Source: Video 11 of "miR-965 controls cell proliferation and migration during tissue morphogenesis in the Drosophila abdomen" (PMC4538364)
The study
The authors film the abdominal epidermis of living Drosophila pupae to test what the microRNA miR-965 does in histoblasts, the small diploid precursors of the adult abdominal epidermis, which lie in nests among large polyploid larval epidermal cells (LECs).

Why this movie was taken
It is a genetic interaction test in the growth phase of the nests. The pupa lacks miR-965 (KO1/KO2) and also carries a string mutant allele (stg EY12388) to lower string, the cdc25 gene that promotes cell division. Atpα-GFP (green) marks cell membranes; H2-RFP (red) marks nuclei. Large nuclei belong to LECs, small ones to histoblasts. Single panel; ADHN and PDHN label anterior and posterior dorsal histoblast nests; A (top) and P (bottom) give orientation. 60 frames; the printed clock runs from 23:00:00 to 42:40:00, apparently hours after puparium formation, so about 20 min per frame. The scale bar is printed as 100 µm (the caption says 50 µm).

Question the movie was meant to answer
How do the histoblast nests and the surrounding larval cells behave over this period in this genotype?

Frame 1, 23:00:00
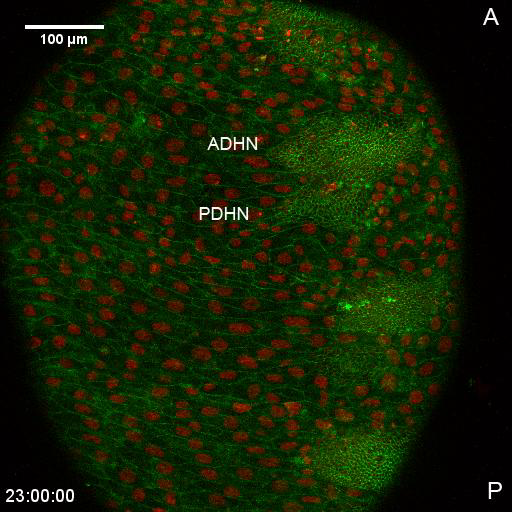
The pupal abdomen is replacing its skin. Large polyploid LECs still make up most of the epithelium, while small diploid histoblasts, grouped as an anterior and a posterior dorsal nest in each hemisegment, will build the adult epidermis. In normal pupae, ecdysone switches on string transcription, which releases histoblasts from G2 arrest; they divide rapidly on stored Cyclin E, then cycle more slowly as the nests grow and spread (PMC2672598). Displaced LECs are extruded and engulfed by hemocytes (PMC8967408), so the sheet stays sealed during the exchange.

This pupa lacks miR-965 and has reduced string. If excess String contributes to the mutant's nest defects, lowering it should change nest growth and LEC replacement; judging that requires the control genotypes, which are not shown here.

At 23 h the nests are already populous but replacement is far from complete. Atpα-GFP outlines a fine mesh of tightly packed histoblasts, whereas the LECs have widely spaced large nuclei and long borders running roughly across the body axis. In the labelled segment, the ADHN and PDHN nearly touch, with one large, unusually intense LEC-type nucleus still between them. In the next segment back, a fainter mesh just behind the main nest is its PDHN. Bright material at some nest edges could be dying LECs or hemocytes, but one frame cannot show which.

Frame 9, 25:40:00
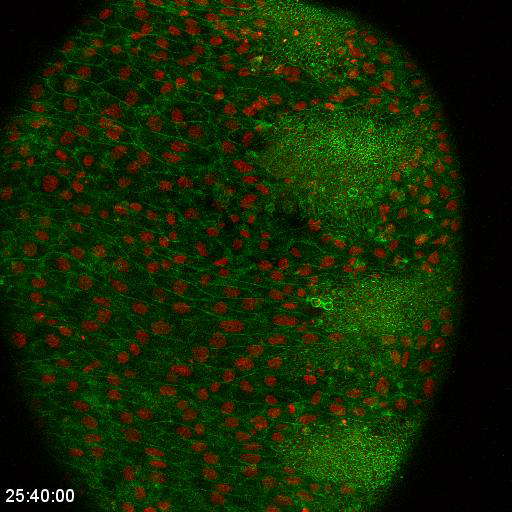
The anterior and posterior histoblast nests of the labelled segment have fused, because the last LEC-type nucleus between them has gone. It broke into fragments within 20 min and was gone by about 23:40, and a continuous Atpα-GFP mesh of small cells fills its place. Its fragmentation suits LEC death with basal extrusion, though the extrusion itself is not resolved. The fused nest and the most posterior nest also push modestly into LEC territory toward the dorsal midline. Reduced string has therefore not stopped the nests from spreading, although division rate cannot be read here.

Replacement is strictly local: LECs away from the nests persist, while those at the fused nest's dorsal edge line its border. The darkening there may be tissue dipping out of focus, so it is not evidence of a gap.

The bright material at the next nest's edge now resolves into rounded, membrane-outlined cells that have shifted just outside the nest, with a small dark pocket beside them since about 23:40. Their persistence and movement fit hemocytes better than static debris, but without a hemocyte marker dying cells remain possible.

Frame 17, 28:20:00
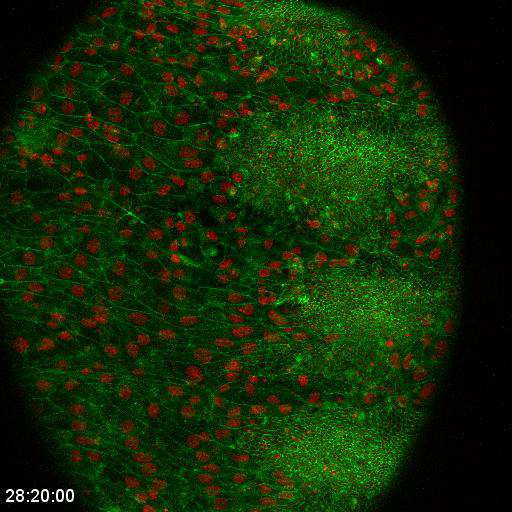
The histoblast nests are now taking over surface from the LECs on several sides. The small-celled Atpα-GFP mesh of the fused nest and of the two nests behind it advances steadily toward the dorsal midline, by several histoblast widths. The LEC band between the fused nest and the next segment's nest also thins laterally to a few nuclei. Bordering LECs must be leaving, probably by basal extrusion, although some at the dorsal front persist and shift ahead of it, so displacement contributes too. Proliferation and histoblast spreading could both drive the advance, and divisions are not resolved.

The bright rounded cells at the next nest's edge stay at the moving border, but lose their ring outlines and become an irregular mass beside a dark pocket. That suits hemocytes changing shape or engulfing an LEC, but also a dying LEC breaking up, so my hemocyte preference is weaker. Rounded bodies and shifting dark patches beyond the fused nest suggest activity beneath the sheet, not a lasting gap.

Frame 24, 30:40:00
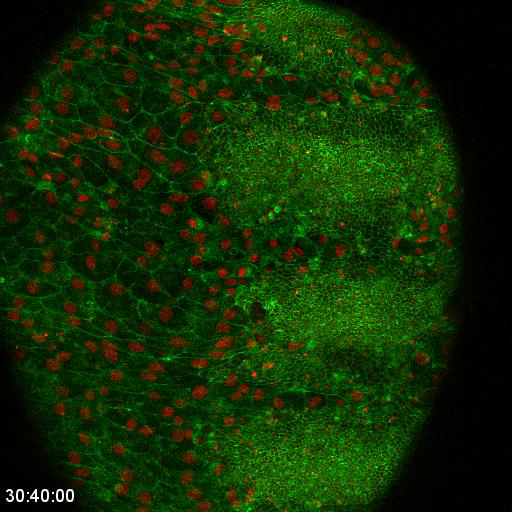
The histoblasts keep gaining ground by removing LECs at the nest borders, and the LEC strips between segments are now giving way. In the segment behind the labelled one, most large nuclei at the dorsal end between its main nest and the fainter PDHN behind it disappear and small-celled Atpα-GFP mesh fills in, so this pair of nests becomes one broad sheet. Laterally, this nest and the fused nest nearly meet, leaving a shrinking LEC island. All the dorsal fronts also move toward the midline, the next nest's furthest. Some bordering LECs shift ahead of it, so they are being displaced as well as lost.

The dark pocket at that front now shows a large, dimming nucleus ringed by bright membrane and histoblasts. It is probably an LEC being extruded or engulfed, although neither act is resolved. Small, intense H2-RFP bodies nearby could be dying LEC nuclei or mitotic histoblasts.

Mesh now covers much of the darkened area behind the fused nest, supporting a focus effect rather than a gap. Toward the midline, many LECs look more polygonal and less stretched, perhaps reflecting changed tension.

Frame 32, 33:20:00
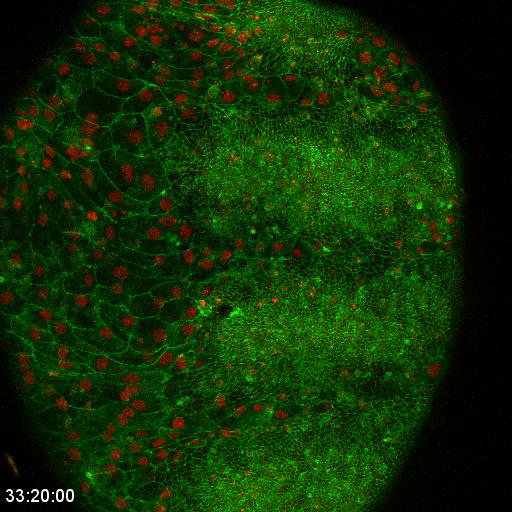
The histoblast nests are joining across segment boundaries as the LECs between them are lost. Laterally, the fused nest and the next segment's nest now share a broad Atpα-GFP mesh, leaving a shortened row of LECs nearer the midline and a small lateral remnant. Histoblasts at this junction have wider outlines than those in the nest centres, so cell spreading probably helps cover the ground. The next boundary back narrows similarly, whereas the strip in front of the fused nest barely changes: LEC loss is not synchronous.

The dorsal fronts also advance, with surviving LECs shifting ahead. Around 31:40–32:20, clusters of small, intense H2-RFP bodies appear along the dorsal fronts of both the fused and the next nest and within the nearby mesh, then partly disperse, leaving some at the next nest's front. Their fragmentation and rapid turnover suit dying LEC nuclei, perhaps carried by hemocytes, better than mitoses, though neither is proven. In other pupae, LECs do switch from isolated to clustered apoptosis in this later phase (PMC11472926).

The dimming nucleus in the dark pocket vanishes, yet the pocket persists and travels with the front. Loss of that one LEC therefore cannot fully explain it; repeated LEC loss or a small lesion is possible.

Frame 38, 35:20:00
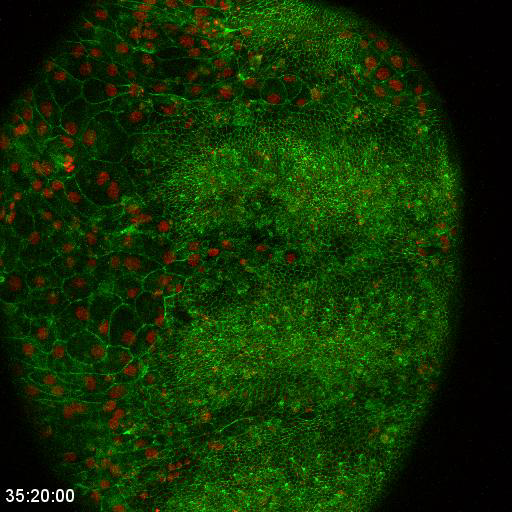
Histoblasts are closing the gaps between segments one boundary at a time. The boundary behind the next nest nearly finishes: its chain of large LEC nuclei drops to a few near the midline. There, a lens-shaped, bright-rimmed LEC outline seen at 34:40 narrows to a single Atpα-GFP line by 35:20 amid small-celled mesh, as expected if an LEC surface closes before the cell leaves the sheet, though extrusion is not seen. The row behind the fused nest only shortens, and the strip in front still holds LECs, so removal remains asynchronous.

The fused nest's dorsal front advances clearly. Paired LEC nuclei ahead of it shift together toward the midline while others beside the front disappear, so displacement and loss continue side by side.

At the next nest's front, the intense H2-RFP bodies vanish within about 20 min and the ragged bright mass then fades. The dark pocket, bordered by a strong, angular LEC membrane, shrinks and becomes fainter. This favours transient LEC clearance followed by histoblast infilling over a lasting lesion.

Scattered bright Atpα-GFP spots within the nests may be early sensory-organ or rounded dividing cells; neither is established.

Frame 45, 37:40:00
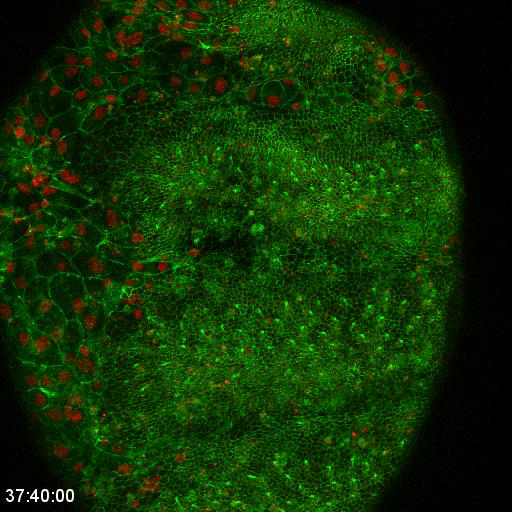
The histoblasts have almost sealed the boundary behind the fused nest. Its row of large LEC nuclei is reduced to one isolated nucleus and a wedge at the dorsal end, where crowded, elongated Atpα-GFP outlines suggest converging fronts squeeze the last cells. The seam behind the next nest also disappears into mesh, although several LEC nuclei remain at its dorsal end, so that boundary is close to final closure. In front of the fused nest, LECs persist, but histoblasts now encircle a small LEC group.

All dorsal fronts advance, with border LECs partly pushed ahead and partly lost. At the next nest's front, the angular membrane contracts into a knot of small bright polygons, consistent with LEC apices constricting before extrusion, though neither step is resolved.

Rounded Atpα-GFP bodies, seen on and off near the boundary behind the fused nest for many hours, stand out brightly in its dark area from about 37:00; hemocytes clearing remains are plausible.

The scattered bright Atpα-GFP spots become more numerous and regularly spaced. That persistent pattern favours developing sensory organs over brief mitoses, without a fate marker to confirm it.

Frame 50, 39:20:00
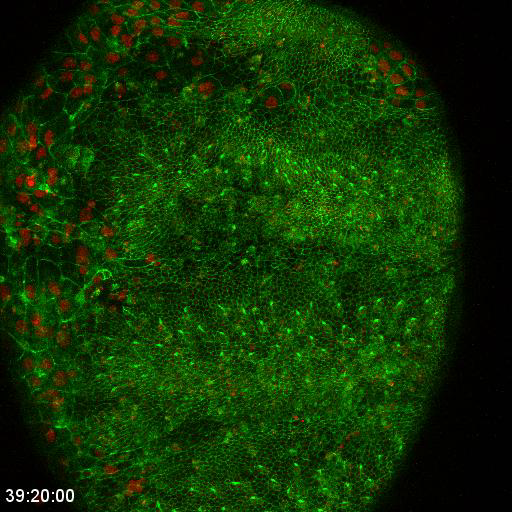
The histoblasts have now removed the last isolated LEC from the boundary behind the fused nest: its nucleus is dim at 39:00 and gone by 39:20, and small-celled Atpα-GFP mesh covers the site. At the dorsal end, a narrow wedge of LECs persists between long parallel membranes, retreating toward the midline. In front of the fused nest, the LEC row loses several nuclei, and the encircled group shrinks but survives.

The fused nest's dorsal front advances clearly as nearby LECs disappear or crowd toward the midline. Wider histoblast outlines there suggest that spreading contributes. From 39:00 a two-lobed, speckled Atpα-GFP patch comes into view near this front; it could be a hemocyte or LEC remains, without a marker to tell.

At the next nest's front, the bright knot does not close. It opens into a scalloped loop while the adjacent pocket darkens again around several clustered nuclei. This weakens my reading of apices simply constricting and of a pocket nearing infilling; repeated, untidy LEC clearance or a small lesion fits better.

The bright Atpα-GFP spots become elongated and align in rows, especially in the next segment, strengthening the case for developing bristle organs.

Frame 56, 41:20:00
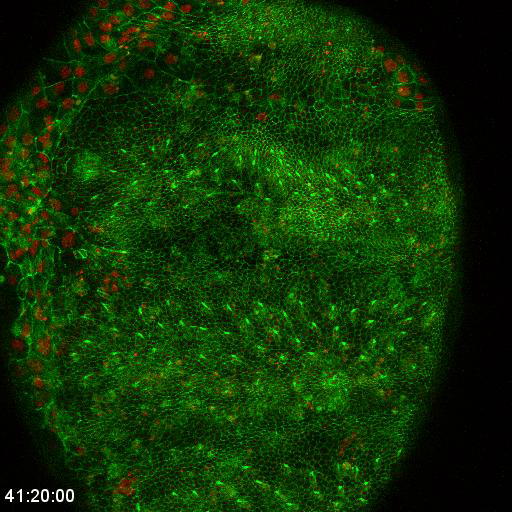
The histoblasts are squeezing the remaining LECs into a narrow dorsal strip. Beside the next nest, LEC membranes now run long and parallel to the body axis where they were irregular polygons at 39:20. This fits compression or stretching by the advancing front, while border LECs continue to be lost.

At that front, the scalloped loop tightens to a small triangular ring by about 39:40, and Atpα-GFP mesh fills most of the dark pocket by 41:20. That weakens my lesion reading and favours delayed LEC clearance. One large nucleus there stays almost in place as histoblasts surround it, then breaks into small H2-RFP bodies from about 41:00. This is probably an extruded LEC dying beneath the sheet, perhaps inside hemocytes.

The wedge behind the fused nest shortens to a thin bright seam after the LEC nucleus at its tip fragments at 39:40–40:00. In front, most of the LEC row is gone and the encircled group is reduced to two small or faint nuclei amid mesh, though a lateral LEC island persists.

The speckled Atpα-GFP patch near the fused nest's front enlarges and drifts slightly away from the midline while the histoblast mesh beside it flows toward the midline. It therefore probably lies beneath the sheet, as a hemocyte or extruded LEC would.

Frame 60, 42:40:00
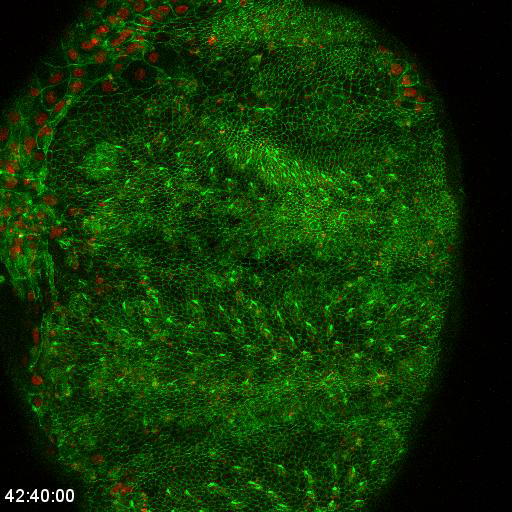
The histoblasts have nearly finished replacing LECs over the imaged flank, leaving mainly a band at the dorsal midline: roughly 55 LEC nuclei remain in view, against about 350 at 23:00. Beside the next nest, the strip thins to a few nuclei and is about one nucleus wide at 42:20. By 42:40 a dark notch opens along it, bordered by frayed Atpα-GFP membranes, while LECs just anterior remain crowded and the rest of the sheet hardly shifts. The strip has probably buckled or sunk out of focus as LECs were lost; a tear is possible, but these frames cannot settle it.

The fragmented nucleus beneath the next nest fades by 42:40. Small, intense H2-RFP bodies appear there and at the encircled group in front of the fused nest at 42:20, then mostly vanish within 20 min. The encircled LECs are now lost into mesh, consistent with rapid clearance of dying nuclei. The seam behind the fused nest also fades, while the lateral island persists, reduced.

Bristle-like spots stay aligned. Reduced string permits extensive replacement here, but dorsal closure is incomplete, and any rescue needs the control genotypes.

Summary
Small diploid histoblasts build the adult abdominal epidermis by dividing and spreading while polyploid LECs leave, normally by extrusion and hemocyte engulfment (PMC8967408). At 23:00 the nests were populous islands in LEC territory. The labelled anterior and posterior nests, almost touching at the start, fused once the last LEC nucleus between them broke up by 23:40; the next segment's pair closed its dorsal gap by 30:40. From 28:20 the dorsal fronts advanced clearly toward the midline, with border LECs partly lost and partly pushed ahead. Nests then joined across segments one boundary at a time. The one behind the next nest nearly closed by 35:20, where one LEC outline narrowed from a lens to a line, and the one behind the fused nest lost its last isolated LEC by 39:20. The boundary in front lagged. Brief, intense H2-RFP bodies probably mark dying LEC nuclei. Bright Atpα-GFP spots became regular by 37:40 and elongated and aligned by 39:20, probably as bristle organs. LEC nuclei in view fell from roughly 350 to 55. By 42:40 histoblasts covered most of the imaged flank, leaving a dorsal LEC band and a small lateral island.

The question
Descriptively the answer is clear: in this pupa the nests fuse (by about 24:00), spread (28:20 to 35:20) and join between segments (33:20 to 39:20), while LECs disappear mainly at nest borders. By 42:40 replacement is extensive but dorsally incomplete, and recording stops there, so it is unknown whether closure finishes. Clearance beside the next nest was untidy, but its cause is unknown. The study's companion movies give a first comparison. In the miR-965 mutant without the string allele, the two anterior nest pairs have hardly spread by 42:00 and lie among LECs, although a more posterior segment spreads well; the control and miR-965 rescue pupae are almost covered by 42:20 to 42:40. This pupa resembles the latter two, as expected if lowering string helps. That is not proof: it is one animal per genotype with different markers, segments vary even within the mutant, and no string-only growth-phase movie is available. Divisions, String levels and extrusion itself are not resolved.

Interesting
1. LEC loss is asynchronous. The boundary in front of the fused nest lags those behind, and a reduced lateral LEC island survives at 42:40. Local differences in LEC death or histoblast pressure could explain this. The timing difference is clear in this animal; the cause is a guess. Several pupae with a caspase reporter would test it.

2. LECs change shape. Their borders run across the body axis at 23:00, become polygonal toward the midline by 35:20, and run along the axis beside the next nest by 41:20. Advancing histoblasts may alter LEC tension. The shape change is fairly certain, its mechanics are not. Laser cuts of LEC borders and myosin imaging would test it.

3. A dark pocket sits at the next nest's tip from about 23:40, travels with its front, mostly fills by 41:20, and a notch opens in the dorsal strip near the same axial level by 42:40. Delayed LEC clearance is likelier than a lesion, but its presence almost from the start keeps a lesion possible; any link to the notch is speculative. Z-stacks with hemocyte and junction markers, compared across genotypes, would decide.

